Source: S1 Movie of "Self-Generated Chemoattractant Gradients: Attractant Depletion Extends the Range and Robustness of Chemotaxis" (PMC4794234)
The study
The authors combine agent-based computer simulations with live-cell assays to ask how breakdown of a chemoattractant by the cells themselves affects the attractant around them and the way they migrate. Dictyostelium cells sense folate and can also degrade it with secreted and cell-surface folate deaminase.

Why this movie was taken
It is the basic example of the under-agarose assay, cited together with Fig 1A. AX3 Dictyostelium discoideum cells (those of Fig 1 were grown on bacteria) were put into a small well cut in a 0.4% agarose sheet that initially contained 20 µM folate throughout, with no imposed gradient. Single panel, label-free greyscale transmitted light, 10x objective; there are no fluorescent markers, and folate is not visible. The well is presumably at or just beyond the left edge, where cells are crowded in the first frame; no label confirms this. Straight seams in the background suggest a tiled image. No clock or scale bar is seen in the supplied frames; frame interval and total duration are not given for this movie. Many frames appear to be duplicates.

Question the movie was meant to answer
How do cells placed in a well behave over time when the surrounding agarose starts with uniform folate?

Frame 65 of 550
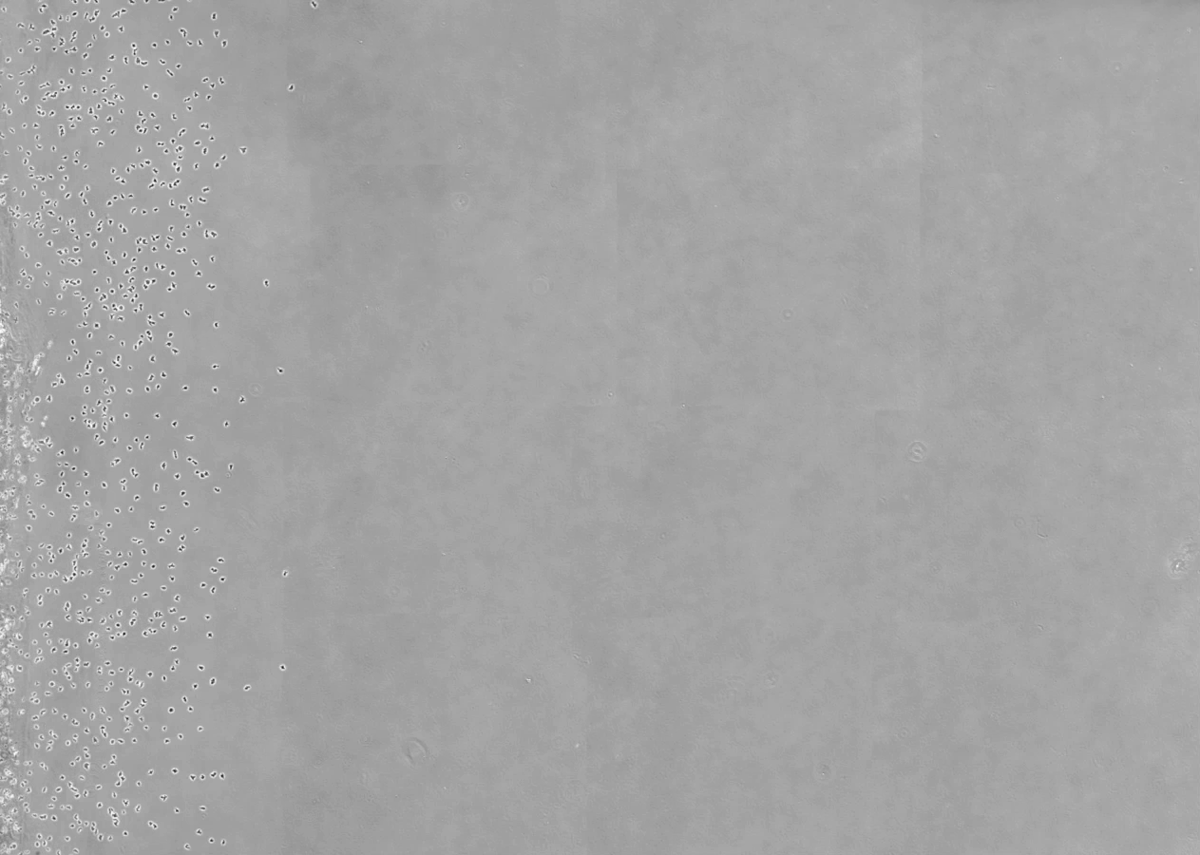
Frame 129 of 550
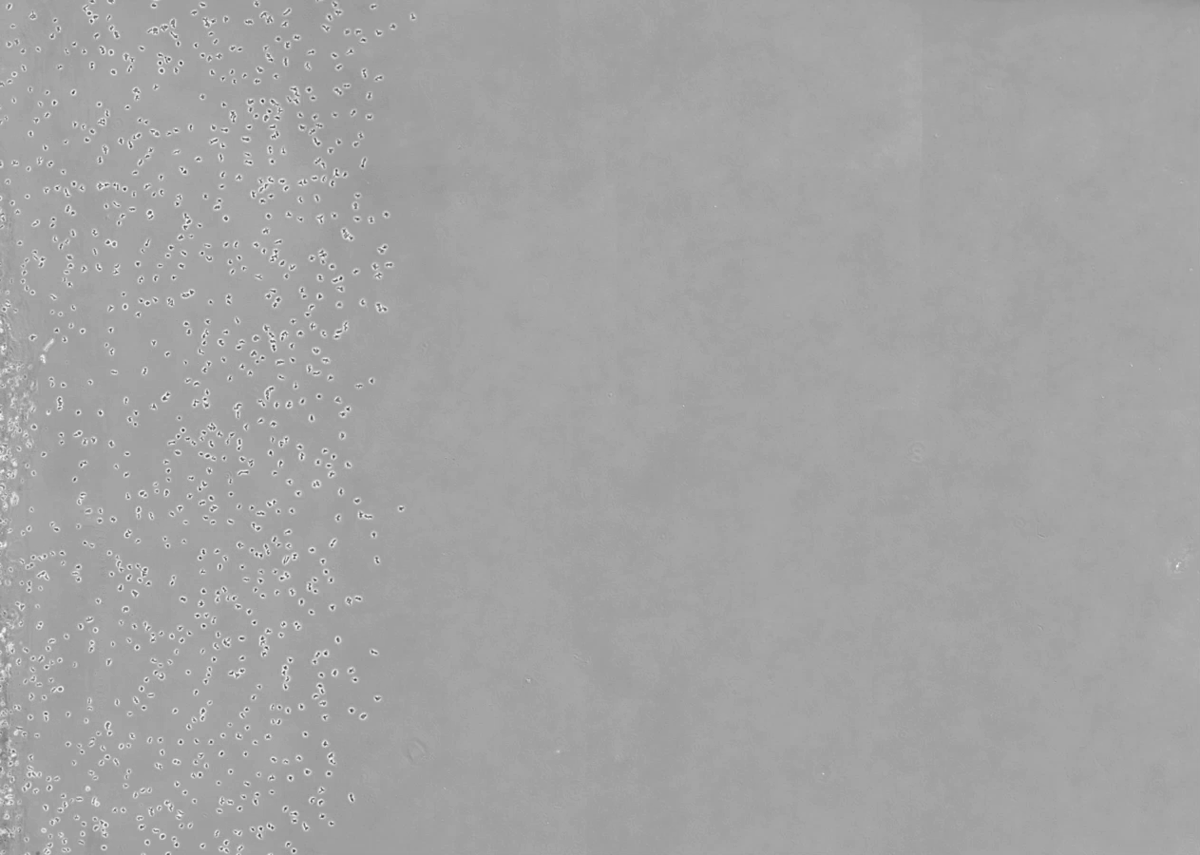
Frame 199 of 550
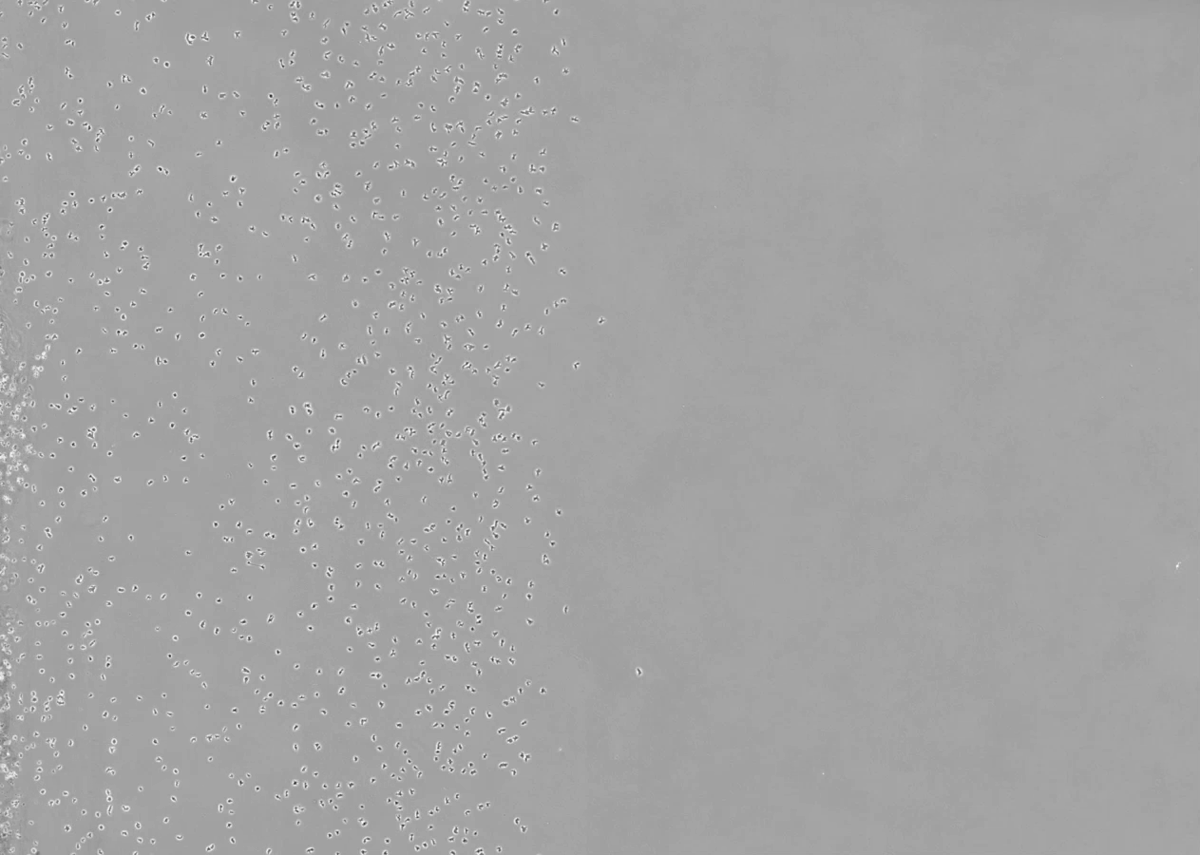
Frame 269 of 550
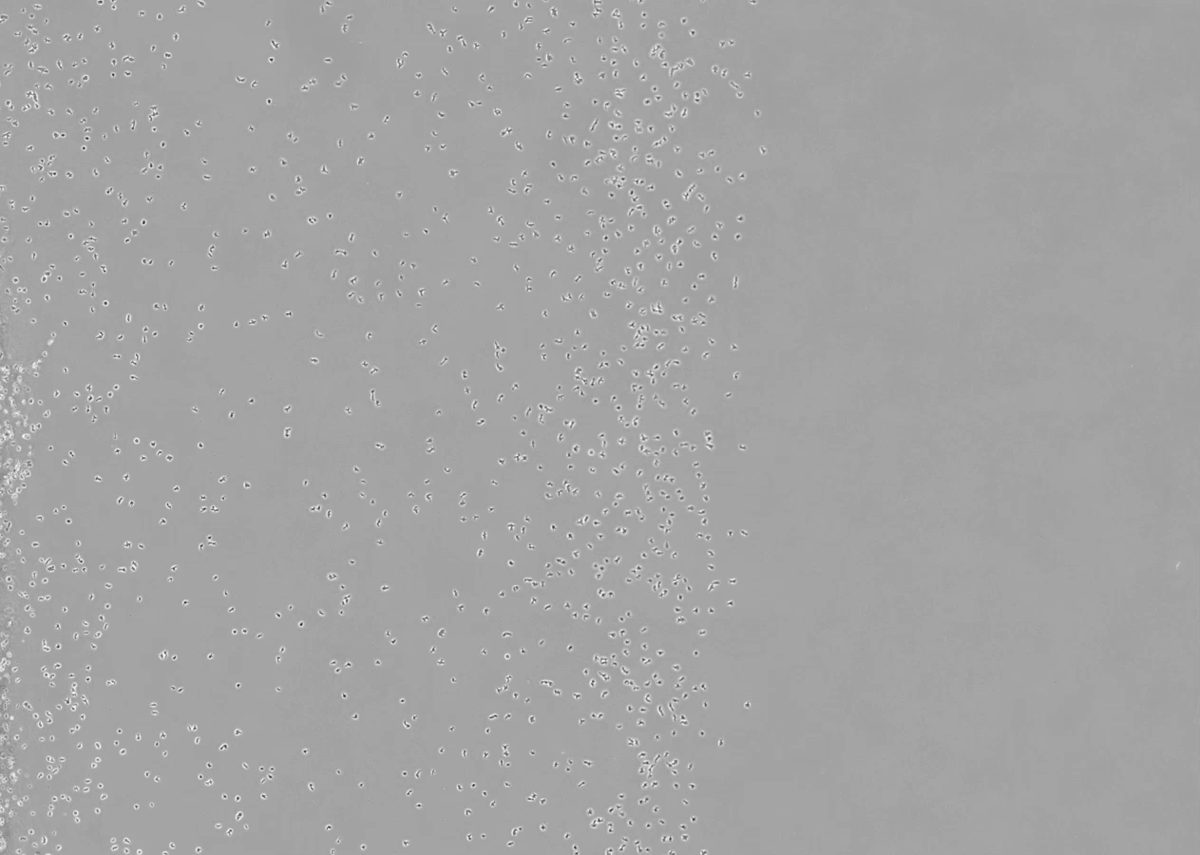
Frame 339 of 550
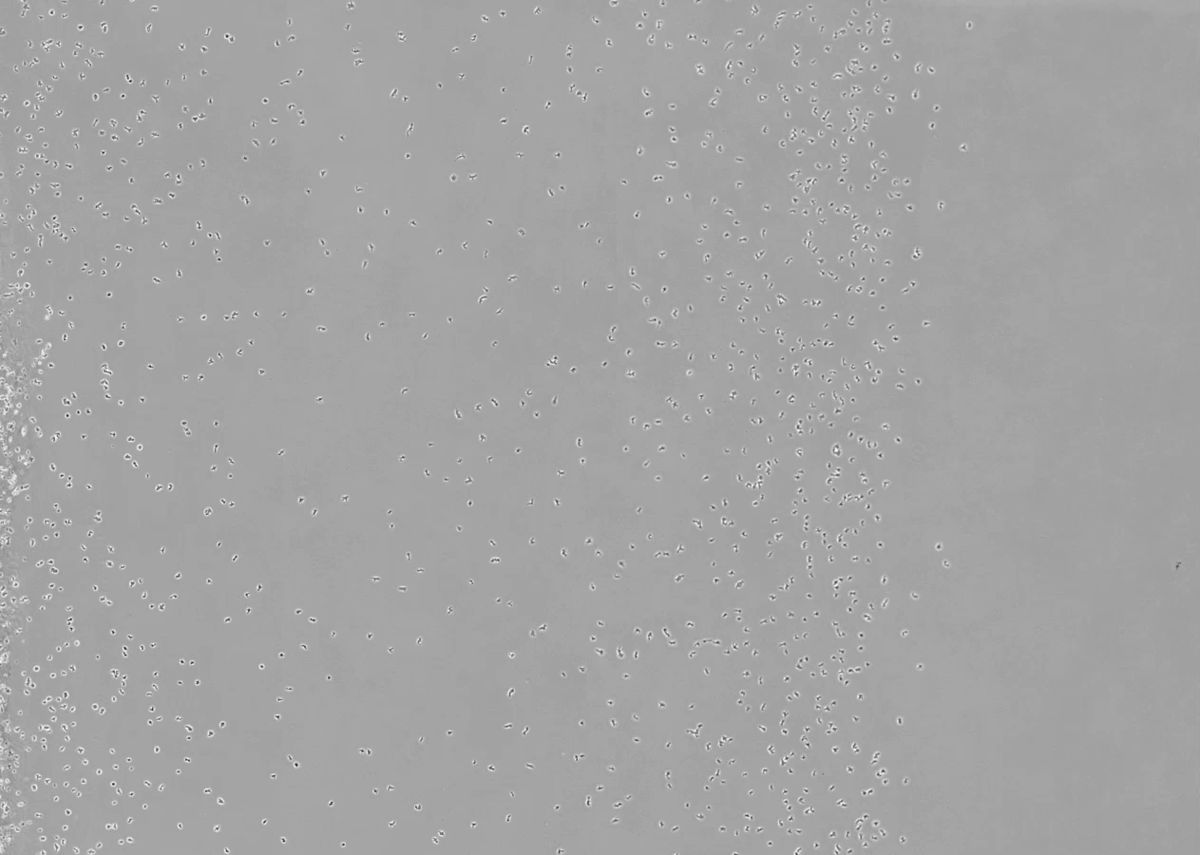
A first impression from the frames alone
A solitary cell shows that the wave travels well below the speed a single amoeba can sustain. Seen: from about frame 188 to 220 one cell outruns the margin at roughly one and a half to two times its pace (rough reading from contact sheets), then makes no outward progress between 220 and 251. Established: an attractant-clearing wave can be limited by cell speed or by how fast cells clear attractant. Inference: if this cell is typical, crawling ability does not set the wave speed. Folate clearance or imperfect steering would set it, which could also explain why the wave loses cells without slowing. The earlier notes described the runner but did not draw this conclusion. It is one cell and may be unusually fast.

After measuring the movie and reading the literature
Stray amoeba overshoots, wanders, and is caught up
One unusually fast amoeba ran ahead of a migrating crowd, then kept crawling without outward progress until the crowd reached it, as the authors' own model says should happen to any cell that gets ahead.

What cannot be tested comes first. Folate is invisible here, and neither its dose nor the enzyme was varied in this movie, so the cause of the runner's turn and the limit on wave speed are both inference. The one control I could add, matching cells by their preceding heading, came out mostly against a general loss of steering ahead of the wave.

What is seen is one cell in one movie. Between frames 188 and 220 it travels outward at 4.50 px per frame while the margin advances at 2.73, and its lead reaches 148 px. From 220 to 251 it makes no outward progress (-0.31), and by frame 256 the margin is almost on it. It does not stop: it crawls at 4.6 px per frame in no useful direction. The observation is correct with that refinement.

The first reader inferred that crawling ability does not set wave speed, if this cell is typical. It is not: 0.19% of 2,601 comparable windows are as fast, and 0 of 119 margin windows in the same period exceed 5.3. An ordinary margin cell crawls at 3.7 and is 71% directed, which nearly accounts for the front's speed. Imperfect steering therefore uses up some spare crawling capacity; that half stands. Clearance as the limit is untested. The front is straight in time, against a simple square-root law, but constant clearance would also give a straight line.

Do leading cells generally lose direction? Outward speed falls from 2.67 at the margin to 2.07 beyond 30 px (43 tracks) and 1.07 beyond 50 px (14 tracks), without slower crawling. But cells already heading outward continue equally well beyond 30 px (2.65, 26 tracks) and at the margin (2.69). Beyond 50 px only 7 matched windows exist, too few to judge. Random turning by a fast cell is thus a serious rival, at about 30%. Of 18 track fragments that led by 50 px or more, 11 are seen to be recaptured; 7 have unknown fate.

The source paper already contains the recapture. S1 Fig says the wave will catch up with any cells that get ahead. Fig 5 plots outward speed falling beyond the wave and draws undirected cells in saturating folate. Fig 2A gives dose dependence. Later work varies dose and cell number, and a refit of these data says saturation slows the very front cells.

What is left is small: a partly persistent spread in crawling speed among 391 wave tracks (r=0.61, or 0.48 after removing time and position), absent from the identical-cell simulations. Tracking isolated outriders at several folate doses would separate lost cues from random turning.

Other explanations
1. Fast cell plus persistent random turning, with no change in cue (about 30%). For: matched on prior heading, cells beyond 30 px go on as well as margin cells (2.65 versus 2.69); one wrong turn is enough to be caught. Against: the runner made no net progress for 31 frames, and 5 of 17 unmatched windows beyond 50 px moved inward; matching itself removes cells that have already turned.
2. Contact or cell-cell signals keep margin cells directed and are lost when alone (about 8%). Fits the runner, untested.
3. Stitching, drift or tracking error (<2%): excluded by the static speck and raw frames.
Separate question, what limits the wave: clearance as the dominant limit at 20 uM, about 25%, not testable here. For: Fig 2A waves go less far at 100 and 1000 uM; PMC7066204 reports slower simulated waves when breakdown is limiting and lower performance with fewer real cells at 20 uM. Against: Fig 2A distances are similar at 1 and 10 uM; the front is straight in time, though constant clearance by a constant number of cells also gives that.
The runner as a typical cell: rejected (0.19% of windows).

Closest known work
PMC4794234 (source, opened) is nearest: same recapture, in model and averages; no single-cell excursion in S1 Movie and no path-versus-net speed. PMC7066204 (opened, passages): same system; simulated wave speed depends on attractant level, and real distance on cell number at 20 versus 1 uM; no runner seen in the passages read. PMC5095226 (opened, passages): refits Tweedy Dictyostelium data; receptor saturation makes the very front cells slower so that followers catch them; densities, not tracks. PMC8378850 (opened, passages): oxygen-driven Dictyostelium ring, instantaneous speed fairly constant across the colony; different cue. PMC12403085 (abstract only): theory of mixed populations. Left as new: one tracked excursion and a measured spread in wave-cell speed, both small additions.

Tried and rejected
Prior-heading control largely removed the deficit beyond 30 px; the claim that leading cells in general lose steering is withdrawn. Speed matching alone had kept it (2.95 versus 2.03). Mid-window bins showed little loss of outward speed ahead, even 3.42 beyond 60 px (6 tracks, including the runner); start-of-window bins were used because mid-window bins select on the outcome. The speed correlation fell from 0.61 to 0.48 after removing time and position. The premise that the wave loses cells was not reproduced within 100 px of the front (238-253 cells); a wider wave definition could differ. The first detection call lost its output and was rerun (8, 11, 18). The automatic runner track broke at frame 227; a dedicated track was checked in raw frames (23, 32) and is not used for identity after about frame 256. Microns per minute were not calculated: no frame interval is given.

